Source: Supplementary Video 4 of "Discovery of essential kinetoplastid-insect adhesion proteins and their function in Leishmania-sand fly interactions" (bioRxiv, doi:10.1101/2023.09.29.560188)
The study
Leishmania mexicana has a free-swimming form, the promastigote, and a form attached to a surface by its flagellum, the haptomonad. The authors compare the proteins of attached and unattached flagella, tag candidates with fluorescent proteins, delete selected genes, and study the parasites in culture and in sand flies.

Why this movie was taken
It is one of several time-lapse films following single candidate proteins in live parasites on glass. The cells express one candidate, KIAP2, tagged at its C-terminus with mNeonGreen (green); no gene is deleted. Grey is the transmitted-light image. Promastigotes were cultured for 12 h in a glass-bottom dish, which was washed before filming by confocal microscopy at 28°C with 5% CO2; cells about to adhere were chosen. Single panel, about 6 h in total, played at 1200x; 377 frames, so roughly 1 min apart (calculated, no clock printed). Scale bar 5 µm. Other parasites are also in the field.

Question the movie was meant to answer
Where is KIAP2 in the cell over time, and how do its signal, the flagellum and the cell body change, if at all, while the parasite is on the glass?

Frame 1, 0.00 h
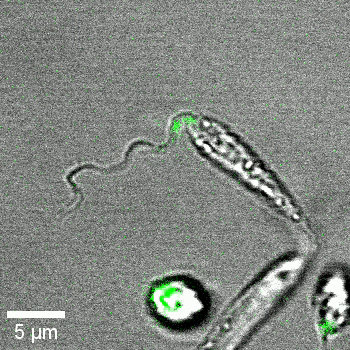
This is a *Leishmania mexicana* promastigote with a single flagellum, built on a microtubule axoneme and a paraflagellar rod, that leaves the flagellar pocket at the front of the cell. Normally the flagellum beats and pulls the cell along. In the sand fly it can also become an anchor: haptomonads hold on to the foregut lining, notably at the stomodeal valve, through a shortened, enlarged flagellum whose membrane is backed by a dense, filament-rich plaque. The same conversion happens on glass. KIAP2-mNeonGreen lets us ask where this candidate sits as the anchor is built, and whether its gathering goes with loss of the flagellum.

The central cell is still promastigote-like, with a slender body and a thin, wavy flagellum about as long as the body or longer. KIAP2 is already concentrated in the flagellum's first few micrometres, in patches near its exit and around the first bend, with little signal beyond. That stretch is probably where adhesion is starting, though one frame cannot prove contact. The rounded neighbour carries a much stronger curved KIAP2 signal; it may be a haptomonad already anchored and seen end-on. Another cell has KIAP2 at one end, so the cells are probably at different stages.

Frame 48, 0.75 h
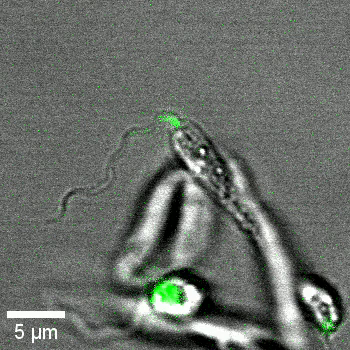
The parasite has drawn its body up to a fixed point on its own flagellum and now pivots there. Within the first few minutes the KIAP2 patch at the first bend stays put, while the patch at the flagellar exit, together with the front of the cell, closes a gap of roughly 1.3 µm and merges with it. The outer patch is therefore the likely first adhesion site, and some pulling along the flagellum probably brought the body in. KIAP2 in the merged deposit does not exceed the two patches together, so joining, rather than net gain, explains it so far. A faint KIAP2 trail still runs along the next few micrometres.

The body swings through a wide arc, one way and back, while the flagellar exit stays within roughly a micrometre of the same spot. The distal flagellum keeps changing its curves, so it is still free. It reads about 14 µm beyond the deposit against nearly 16 µm at the start, a modest loss that tilt could explain. The rounded neighbour and the cell with KIAP2 at one end also hold their places while other parasites come and go, consistent with both being attached.

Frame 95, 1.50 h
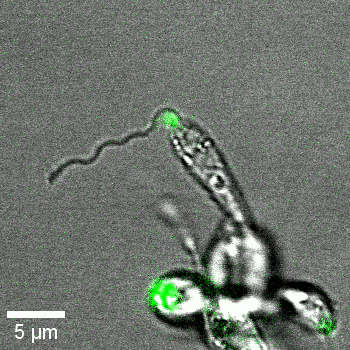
The parasite is consolidating its anchor by loading KIAP2 into it. From about 0.8 to 1.2 h the in-focus signal of the deposit rises by roughly a third and its width grows from about 0.9 to 1.2 µm, while the trail along the shaft fades away. Protein from the trail was probably gathered in, though the gain looks larger than the loss, so new delivery through the flagellar pocket may contribute.

The body again swings widely about this base and returns, while the flagellum sweeps through different directions. The grip therefore appears confined to the flagellum's first micrometre or two, with the shaft beyond still free. That shaft now hooks tightly around the deposit, which is broader than the flagellum, so this stretch has probably widened. In mature haptomonads KIAP2 belongs to the filament network between the adhesion plaque and the front of the cell [PMC13416946], which this position would fit.

The free flagellum reads about 13 µm, perhaps 1 µm less than at 0.75 h, so disassembly may be starting but is not yet established. The body is still long and tapered, and both KIAP2-positive neighbours stay in place.

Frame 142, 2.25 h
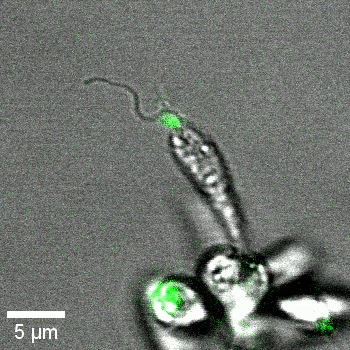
The parasite now dismantles its flagellum while keeping its anchor. The free shaft has gone from about 13 µm to 9–9.5 µm, with most of the loss in the first part of the interval. It stays short through several postures, so tilt alone is unlikely to explain it. The remaining shaft still changes its curves, so it is not glued down. Loss probably comes from net axoneme disassembly at the distal tip, as in other shortening flagella, but the site of removal is not resolved.

From about 1.6 h fine threads and short beaded tufts come and go along the proximal flagellum and beside the deposit. They resemble the membrane streamers that attaching *Leishmania* shed from the flagellum [PMC10195081], and surplus membrane from a shrinking shaft could supply them.

KIAP2 stays compact at the flagellar exit, with no further gain and no return along the shaft. The flagellum now leaves from the deposit's far side, so the earlier hook was only a posture. The front of the body has broadened from about 2.8 to 3.3 µm and the rear has narrowed to a tail, an early step toward the stumpier haptomonad shape.

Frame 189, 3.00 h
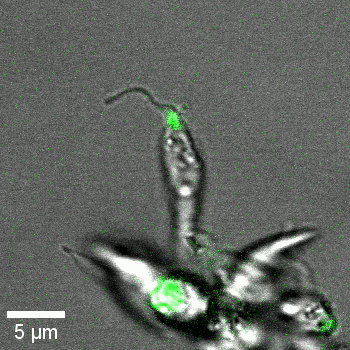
The parasite continues to shorten its flagellum while adding to its anchor. The free shaft goes from about 9–9.5 µm to about 7 µm, a gradual loss across changing postures. That fits continued net removal of axoneme and paraflagellar rod rather than a break, though where the subunits leave remains unseen. The curves still change, so the shaft beyond the anchor is free, whether it bends itself or is moved by the fluid. Thin beaded tufts, probably shed flagellar membrane, keep appearing beside the deposit.

KIAP2 remains one deposit at the flagellar exit, but from about 2.6 h its in-focus signal climbs again, by some 15–20%, as the shaft shrinks. It has not spread along the shaft. Its outline lies more along the body axis, probably because the body has turned about it by some 20°, so the anchor still permits pivoting. The body keeps its broadened front of about 3.3 µm and a narrow, blurred tail, whose end is crowded by other cells.

The neighbours' KIAP2 patches stay put amid cell turnover. The cell with KIAP2 at one end shifts its body while that end stays nearly fixed, strengthening the case that it is attached there.

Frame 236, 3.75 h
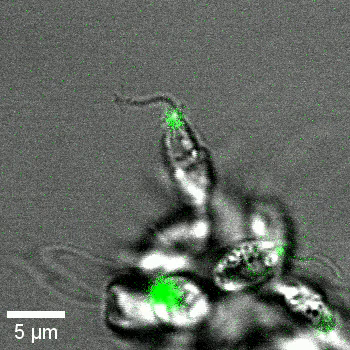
The parasite keeps its anchor and goes on taking down its flagellum, a little more slowly. The free shaft falls from about 7 µm to 5–5.5 µm. Single postures vary by about a micrometre, but its outermost reach declines steadily through the interval, so this is slowing rather than a pause. The shaft still bends, so it remains free. A second, longer flagellum-like line appeared briefly beside the anchor and then disappeared; it was probably a passing parasite's flagellum, not a new one from this cell.

KIAP2 remains compact at the flagellar exit, neither following the shaft nor spreading, and its in-focus signal is up by a further 8% or so. This fits an anchor still being built, though turnover cannot be judged. The body is stumpier than at the start: its front is about 3.4 µm wide, and around 3.7 h only about 10 µm of length is in view. The tail is blurred, so part of that shortening may be the rear lifting off the glass. The abrupt further shortening at the end coincides with overlapping cells.

The two KIAP2-positive neighbours remain attached. A granular newcomer carries a small KIAP2 focus near one end, but that focus moves by micrometres, so it is not yet clearly anchored.

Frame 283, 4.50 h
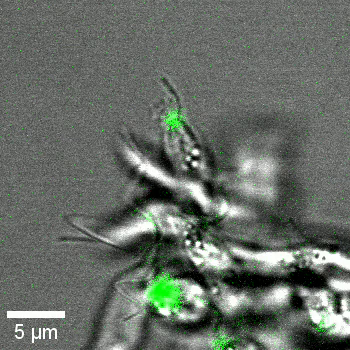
The parasite is still taking down its free flagellum while holding its anchor. The shaft beyond the deposit falls from about 5–5.5 µm to roughly 3–3.5 µm, passing through about 4–4.5 µm on the way. The shaft swings in and out of focus, making single lengths uncertain, but its greatest reach shrinks steadily, so gradual net disassembly fits better than a break. It still changes direction, so it remains free.

KIAP2 stays as one compact deposit at the flagellar exit, with at most a few per cent more signal. A faint beaded edge beside it is probably another membrane streamer like those seen earlier. The body early in the interval is again seen to run back into a narrow tail, so the very short look at 3.75 h was tilt or concealment; its front remains broad, at about 3.4 µm or more.

Passing flagellated cells also carry small KIAP2 foci near the flagellar base, so a focus alone does not show attachment. One additional focus below the rounded neighbour has held its place for about 20 minutes, suggesting a new anchoring.

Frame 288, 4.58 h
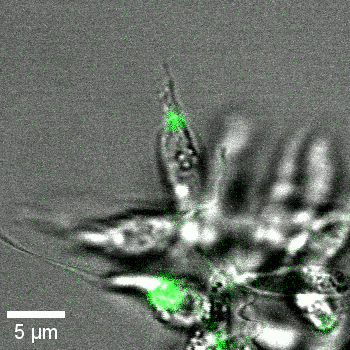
The parasite stays anchored and its flagellum does not measurably shorten in these five minutes. The shaft beyond the KIAP2 deposit reads about 3–4 µm in most postures, in line with the length at 4.50 h once bending and tilt are allowed for. The shaft changes direction, so it is still free. It sometimes looks jagged or doubled: one or more short beaded strands stand beside it, changing shape from minute to minute. They are more like the membrane streamers seen earlier than a second flagellum, which would be expected to keep its form.

The body turns slightly while KIAP2 stays compact at the flagellar exit, again acting as a pivot; its front stays broad and other cells hide its tail. The rounded neighbour and the other attached cells keep their KIAP2 in place. A passing cell briefly shows a KIAP2 focus several micrometres along its flagellum, suggesting that KIAP2 can gather away from the base without lasting attachment.

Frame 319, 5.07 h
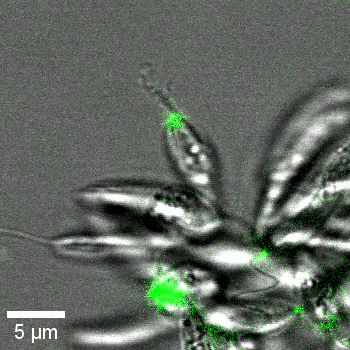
The parasite holds its anchor and goes on losing flagellar shaft. The firm, dark part beyond the KIAP2 deposit goes from about 3–4 µm to roughly 2–3 µm over half an hour, and in a few postures less is seen. Some views reach 4–5 µm only when a paler, branched end is included. The shaft keeps changing direction, so it remains free. Short beaded strands fan out beside it, sometimes two or three at once and never twice alike. Flagellar membrane left over as the axoneme shortens would explain them better than a new flagellum.

The body swings about the deposit by roughly 20°, so the anchor still acts as a pivot. Its broad front is in view, with other cells over the tail. KIAP2 stays compact, with a change in signal too small to call. The second focus seen near the body at about 4.82 h almost certainly belonged to a passing cell with a long flagellum, because it was gone soon afterwards.

The rounded neighbour's body also shifts around its fixed KIAP2 mass, supporting anchorage there. Foci on cells in the crowd appear and vanish, so those cells are probably unattached.

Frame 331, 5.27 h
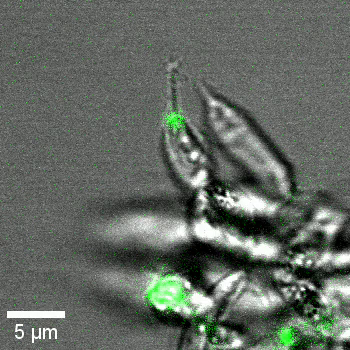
The parasite keeps its anchor, with no clear loss of firm shaft over these 12 minutes: about 2–3 µm is solid beyond the KIAP2 deposit. Past it the flagellum is paler and thinner and ends in a tuft that curls, forks or hooks sideways, taking the total reach to about 5 µm in some views. This fits a short remaining axoneme carrying a tail of emptied flagellar membrane, though movement during the scan could exaggerate the ragged look. The shaft swings from oblique to nearly in line with the deposit, so it is still free, moved either by residual bending or by the fluid. No separate second flagellum is seen.

KIAP2 stays compact at the flagellar exit while the body shifts slightly around it, consistent with a stable component of the attachment. The rounded neighbour also keeps its KIAP2 in place; its paler centre now probably reflects brighter transmitted light, not protein loss. Foci in the crowd remain transient.

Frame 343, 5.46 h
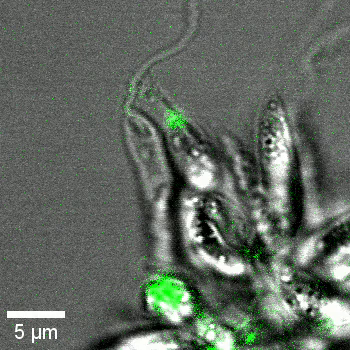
The parasite keeps its anchor, and its own flagellum is a short stub with no clear further loss in these 11 minutes. About 2–2.5 µm of firm shaft projects obliquely beyond the KIAP2 deposit and ends in a granular, frayed tuft that brings the reach to 3–4 µm. The tuft is seen in nearly every clear view, so it is probably a real structure, such as collapsed flagellar membrane, and not only motion during the scan. The long flagella that appear beside it come from passing promastigotes, so they are not regrowth. The latest can be traced to the slender cell alongside, which has only weak KIAP2 signal near its flagellar base.

KIAP2 stays compact at the flagellar exit while the body turns about it by roughly 20°. The visible body is only about 6 µm long, but its posterior end abuts other cells, so its full length cannot be judged here.

The rounded neighbour's body also shifts around its fixed KIAP2 mass, whose centre fills in again, supporting the view that its pallor was not protein loss. Foci in the crowd brighten and vanish within minutes, probably as unattached cells move through focus.

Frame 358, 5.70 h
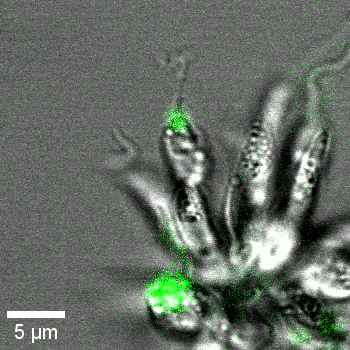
The parasite remains anchored while what is left of its flagellum changes character. The firm shaft beyond the KIAP2 deposit, still 2–2.5 µm at 5.46 h, has shrunk to about a micrometre. From there a faint thread, much thinner than the earlier shaft, runs on to a granular tuft 4–5 µm away, nearly in line with the body. So the reach is kept while the structure inside is lost: probably the axoneme and paraflagellar rod have largely gone and drawn-out membrane remains. A slight change of focus could add to the effect. In the sand fly, some haptomonads likewise keep a long flagellum with only a short axoneme [PMC10195081].

KIAP2 stays compact, a little broader and shifting by well under a micrometre as the body turns around it. The front body repeatedly shows an oval outline about 5–6 µm long and 3.7 µm wide, wider than the 2.8 µm at the start, with a boundary before the granular material behind, which may be an overlapping cell.

The rounded neighbour keeps its KIAP2 mass in place. A short, faintly KIAP2-positive strand appears beside it more than once, possibly a residual free flagellum, but flagellated cells passing close by could supply it.

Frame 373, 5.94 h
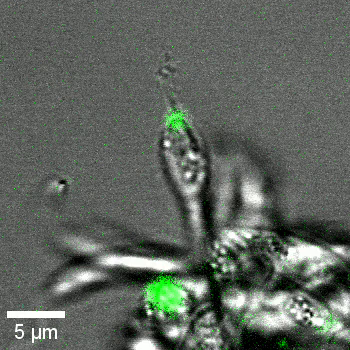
The parasite stays pinned at its flagellar base with almost no firm shaft left. Most views show only about a micrometre of it beyond the KIAP2 deposit, then a faint thread ending in a knotted tuft some 3.5–5 µm out. The tuft is there in almost every posture, so it is probably a real remnant, most likely flagellar membrane, and not just movement during the scan. The body leans obliquely midway and swings back, while KIAP2 stays compact and shifts by only a few tenths of a micrometre, again marking the pivot.

As crowding clears, the oval front is seen to continue into a narrow posterior tail, so the 5–6 µm outline at 5.70 h was only its front. Even so, the whole body is now about 11 µm long and 3.7 µm wide, against about 14 by 2.8 µm at the start. It has become shorter and broader, as attaching cells do [PMC10195081], although a blurred tail lifting off the glass may exaggerate the shortening.

The neighbour's KIAP2 mass also holds. A KIAP2-positive strand several micrometres long projects from it in different directions, then disappears from view. That favours a mobile residual flagellum, although a passing cell is not excluded.

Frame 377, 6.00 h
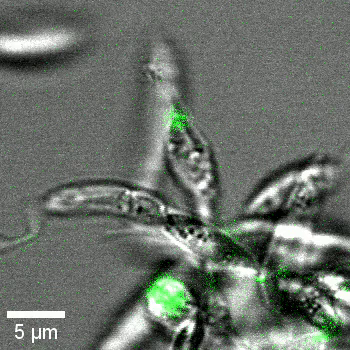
The parasite ends the film still anchored by its flagellar base, with no further change in these four minutes. A faint thread and tuft, reaching about 4 µm, are all that extends beyond the KIAP2 deposit and a very short stub, until a passing out-of-focus cell hides much of them in the last view. The body tilts slightly about the deposit, which shifts by only some 0.3 µm. Its tail slips from view beside another cell, so this last change in length is not real.

Over six hours, KIAP2 gathered at the flagellar exit and its deposit roughly doubled in area, while a free flagellum of about 16 µm was dismantled to this remnant and the body became shorter and broader. That fits a lasting, still-growing component of the anchor. Location alone cannot show that adhesion needs KIAP2, but other work reports that it does [PMC13416946].

The rounded neighbour keeps its KIAP2 mass. By contrast, a slender cell alongside has a long, curving flagellum and no obvious KIAP2 deposit at its exit, although focus or expression could differ. Foci in the crowd flare and shift within a minute or two, so lasting attachment is not shown there.

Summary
*Leishmania* converts its motile flagellum into an anchor, and in this parasite gripping, loading KIAP2 and dismantling the flagellum are overlapping steps. At 0.00 h KIAP2 lies in two patches about 1.3 µm apart on the first stretch of flagellum. Within minutes the body closes up to the outer patch, which stays still, so that patch is the likely first grip. The cell then pivots about the merged deposit. From about 0.8 to 1.2 h the deposit gains roughly a third in signal as a KIAP2 trail along the shaft fades, and it grows again from about 2.6 h. The free flagellum falls from nearly 16 µm (0.00 h) to 13 µm (1.50 h), 9–9.5 µm (2.25 h), 7 µm (3.00 h), 5–5.5 µm (3.75 h) and 3–3.5 µm (4.50 h). By 5.70–6.00 h only about a micrometre of firm shaft remains, carrying a faint thread and tuft, probably emptied membrane. Gradual shrinkage favours net disassembly of axoneme and paraflagellar rod over breakage. The body shortens from about 14 to 11 µm and its front widens from 2.8 to 3.7 µm. In the sand fly, such an anchor would hold the parasite on the foregut lining.

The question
The movie answers this well for one cell. KIAP2 goes from proximal patches (0.00 h) to one deposit at the flagellar base that persists to 6.00 h, does not follow the shrinking shaft, and roughly doubles in area (about 1.0 to 2.4 µm²). Background and a third attached cell's signal stay level over the first four hours, so this is not just display scaling, though changing focus could contribute. Over the same time the flagellum is dismantled and the body becomes shorter and broader; a tail lifting off the glass may exaggerate the shortening. The film probably misses first contact and ends before the cell is fully stumpy. It cannot separate recruitment of existing KIAP2 from new synthesis, or place it within the anchor. Other work puts KIAP2 in the filaments between plaque and cell front and finds it essential for adhesion [PMC13416946].

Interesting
1. The flagellum seems to lose its core before its membrane. Beaded tufts appear beside it from about 1.6 h, and by 5.70 h a thin thread and tuft reach 4–5 µm beyond a stub of about a micrometre. They resemble the membrane streamers of attaching cells [PMC10195081]. The loss of firm shaft is fairly sure; its composition is not. Membrane, axoneme and paraflagellar rod markers filmed together would test it.

2. KIAP2 loading looks stepwise: a rise at 0.8–1.2 h, a plateau to about 2.6 h, then slow growth. The first step may be capture of KIAP2 from the shaft and the second new delivery. Confidence is moderate for the steps and low for the cause; photobleaching the deposit or the shaft in calibrated z-stacks would separate them. The rounded neighbour's KIAP2 also looks fuller later, but its bright transmitted-light image masks signal early on.

3. Parasites gather beside the attached cells, and by 5.46–6.00 h several bodies radiate from the crowd, some with posterior ends inward and flagella outward. This could be cell–cell adhesion resembling a rosette, trapping in the filamentous matrix reported around attached cells [PMC10195081], or chance crowding. Confidence is low; varying cell density, gentle flow and non-attaching mutants would distinguish them.

